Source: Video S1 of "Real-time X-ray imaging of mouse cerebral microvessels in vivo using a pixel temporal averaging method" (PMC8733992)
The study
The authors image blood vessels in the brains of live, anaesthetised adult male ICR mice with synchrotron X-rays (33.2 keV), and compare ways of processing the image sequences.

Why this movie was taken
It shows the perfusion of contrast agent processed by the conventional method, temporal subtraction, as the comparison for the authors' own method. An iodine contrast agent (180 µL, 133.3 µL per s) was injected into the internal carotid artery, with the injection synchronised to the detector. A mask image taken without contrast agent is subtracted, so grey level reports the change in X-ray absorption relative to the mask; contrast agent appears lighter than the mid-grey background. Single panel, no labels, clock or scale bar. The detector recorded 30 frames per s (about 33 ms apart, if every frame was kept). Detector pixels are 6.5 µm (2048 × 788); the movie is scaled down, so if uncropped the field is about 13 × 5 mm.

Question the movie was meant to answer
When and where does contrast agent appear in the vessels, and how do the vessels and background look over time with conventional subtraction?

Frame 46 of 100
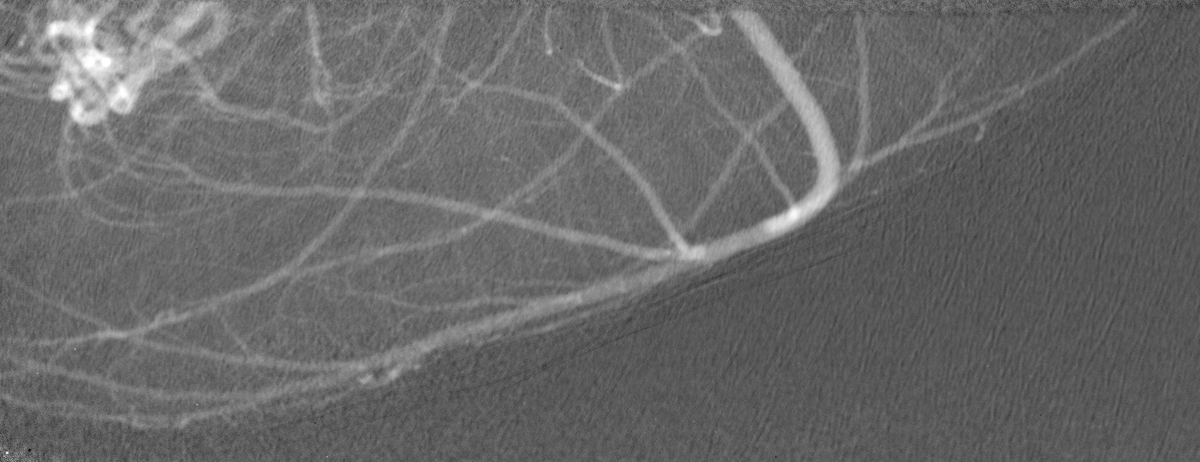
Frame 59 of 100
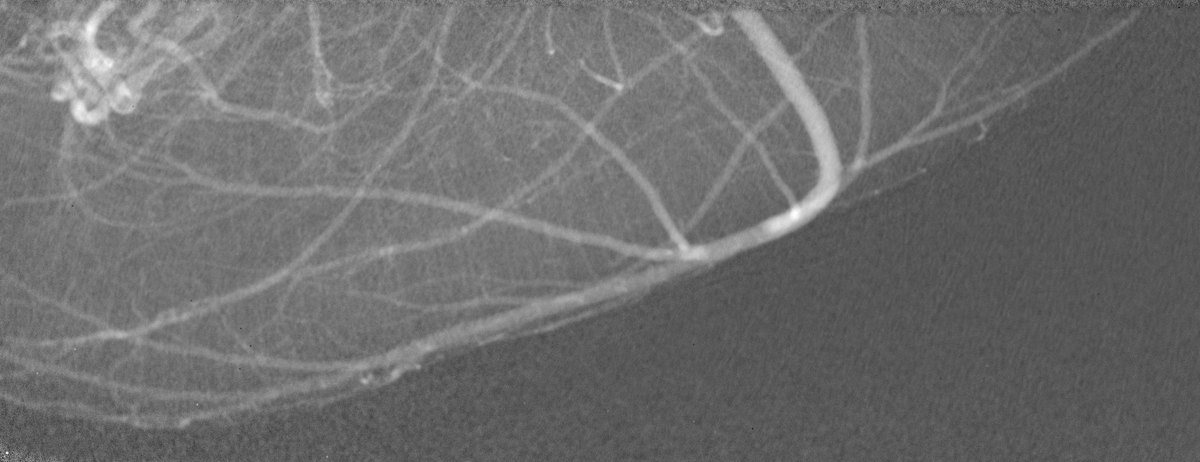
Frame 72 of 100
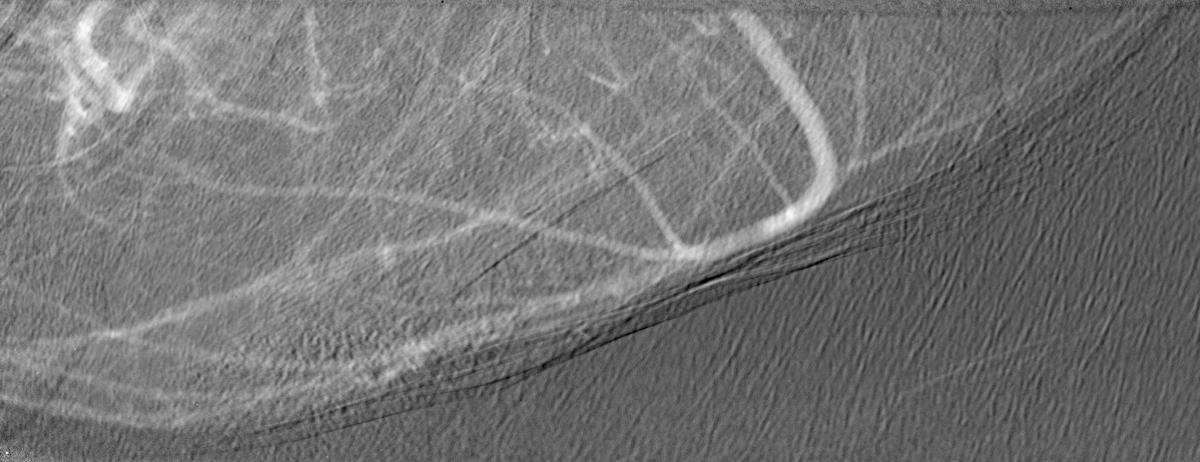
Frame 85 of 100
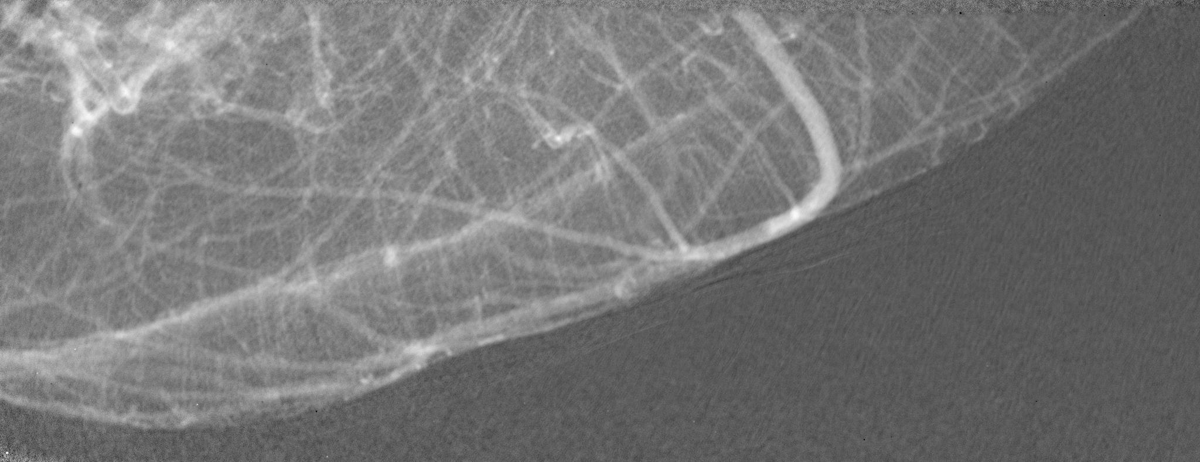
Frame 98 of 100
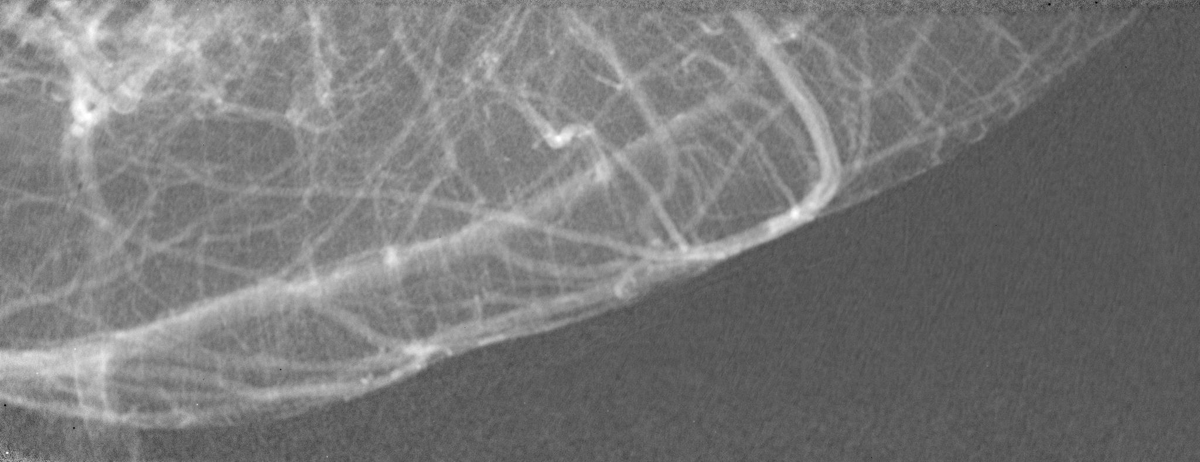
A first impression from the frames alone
Dense and dilute slugs alternate along the coiled arteries. From frame 46 one bend alternates between a filled lumen and a pale core with a lighter rim, on a cycle of about 0.18 s. The upstream loop refills about a frame before the bend at frames 54-56, so opacity travels along the vessel, which simple head motion would not produce. The trunk is much steadier. Probably each heartbeat changes the ratio of injected iodine to unlabelled blood where two supplies meet. The slug length and delay between loops could give beat-by-beat flow speed in a single vessel. A rate of about 330 per minute assumes every frame was kept.

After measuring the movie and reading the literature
Heartbeat-timed slugs of diluted dye in coiled arteries
In one mouse, once the injected X-ray dye had filled the coiled arteries near a rounded bone, paler blood began to enter them about every 0.19 s and moved along the vessel as successive slugs, while the large dye-filled trunk artery varied only slightly.

What is missing comes first: there is no ECG, pump record, occlusion test, anatomical identification or second run. The dilution is seen; its cause is inferred, for one mouse.

The coil beside the rounded bone does alternate between dense and dilute filling. Dye first comes down its left limb in frames 25-26, and the right bend is uniformly bright by frames 39-45. At frame 46 it abruptly loses its centre and then refills. The cycle repeats to the end, every 5.5-5.6 frames, or 0.19 s at 30 frames per s. After registration the core is paler than the rim at 10 of 10 troughs and 0 of 9 peaks; unregistered, at 8 of 10 troughs.

Movement does not explain this. Breathing shifts the vessels by up to about 5.7 pixels, but on a 20-frame cycle, and the alternation is full-sized between breaths. It is ordered in space: upstream loop, bend, then right limb in 9 of 9 beats, before and after registration. The projected speed, about 20-30 mm per s along the direction of the first dye front, suits blood carrying dye, not a pressure wave changing the vessel's width.

The signal is strong at 7 of 7 coil sites (6-22% of the mean). It is not exclusive to them. Five of nine trunk sites carry it faintly (0.5-1.7% across all nine), as do four of twelve other arterial sites, one at 6.7%. This large imbalance argues against mixing at the catheter or pump strokes, which should mark the trunk comparably, but does not exclude a streaming split. The simplest account is dye-free blood joining the route to the coil, with each heartbeat changing its share. Vertebrobasilar blood is a candidate only. Heartbeat timing rests on the rate: trunk displacement shows no peak at this frequency, and bone movement only a weak one. Dose and rate in the Methods give about 40 frames of injection, so the onset may mark the pump stopping; the start frame is not given.

Repetition could not be tested. Video S2 is the averaged version and nearly erases the effect; S3 shows no filled coil and no peak; S5 and S6 ran at 5 frames per s, too slow.

The paper, read in full, attributes periodic changes to tissue movement and does not mention dilution; its figures of this run, now all opened, give no coil time course. Heartbeat-driven contrast pulsatility is established and used in 4D-DSA (PMC7329977); this group described pulsed slugs in the ureter (PMC7467167). This is a well-resolved new case of a known effect, whose collateral-flow reading is plausible but unproven.

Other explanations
1. Head motion or mask mismatch (2%). For: vessels move up to about 5.7 px in breaths, and 2 of 10 raw troughs fail the core/rim test. Against: wrong period, present in breath-free frames, 10 of 10 after registration, ordered lags.
2. Lumen width pulsing with pressure (2%). For: heart-like rate. Against: SD 1.4 while fully filled, pale core, one-frame delays over about 1 mm.
3. Injector strokes (7%). For: no pump record; weak trunk modulation at the same frequency in 5 of 9 sites. Against: absent during filling, starts late, runs to frame 100, coil modulation many times larger than the trunk's.
4. Mixing at the catheter as carotid flow resumes (20%). For: the usual cause of pulsatile contrast; timing fits the pump stopping; trunk weakly modulated. Against: the trunk should then pulse comparably, but shows 0.5-1.7% against 6-22%. A streaming split sending the diluted stream mainly to the coil is not excluded.
5. Aliasing or dropped frames: changes the rate, not the order of events.
6. Overlap at the bend, seen partly end-on: absolute dilution and speed uncertain, not the cycle.

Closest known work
Nearest opened: PMC7329977 (passages), 4D-DSA in pig liver. Same: iodine concentration pulses with the heartbeat through mixing with time-varying flow, is used to measure velocity, and weakens at higher injection rate. Differs: large animal, mixing near the catheter. Left as new: an X-ray view in one mouse of a coil pulsing 6-22% while the same injection's trunk varies 0.5-1.7%, with core/rim slugs.
PMC7467167 (opened, passages), same group's move-contrast imaging: per-pixel frequency analysis, 'intermittent flow', slugs 2.2-4.3 mm long in the ureter; heartbeat is treated as vessel movement, and the slugs are urine.
Abstracts only: PMC5673661, PMC3299776 (synchrotron angiography of rat brain arteries), PMC8802674 (MRI inflow pulsatility), PMC6731569 and PMC3519605 (vertebrobasilar junction flow); none of the abstract text shown describes this.

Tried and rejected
'Confined to the coil' was dropped: 5 of 9 trunk sites and 4 of 12 other arterial sites carry a detectable signal at the same frequency, one at 6.7%. An independent heartbeat in movement was sought: no 0.18 peak in trunk displacement, weak in bone/air. A straight kymograph was muddied past the bend, so speed rests on the upstream limb. The lower-left bends' lag is ambiguous by a whole cycle and was not used. No 0.18 peak in S3. First registration attempt failed on a software argument, rerun in a check. Searches found no mouse confluence description.

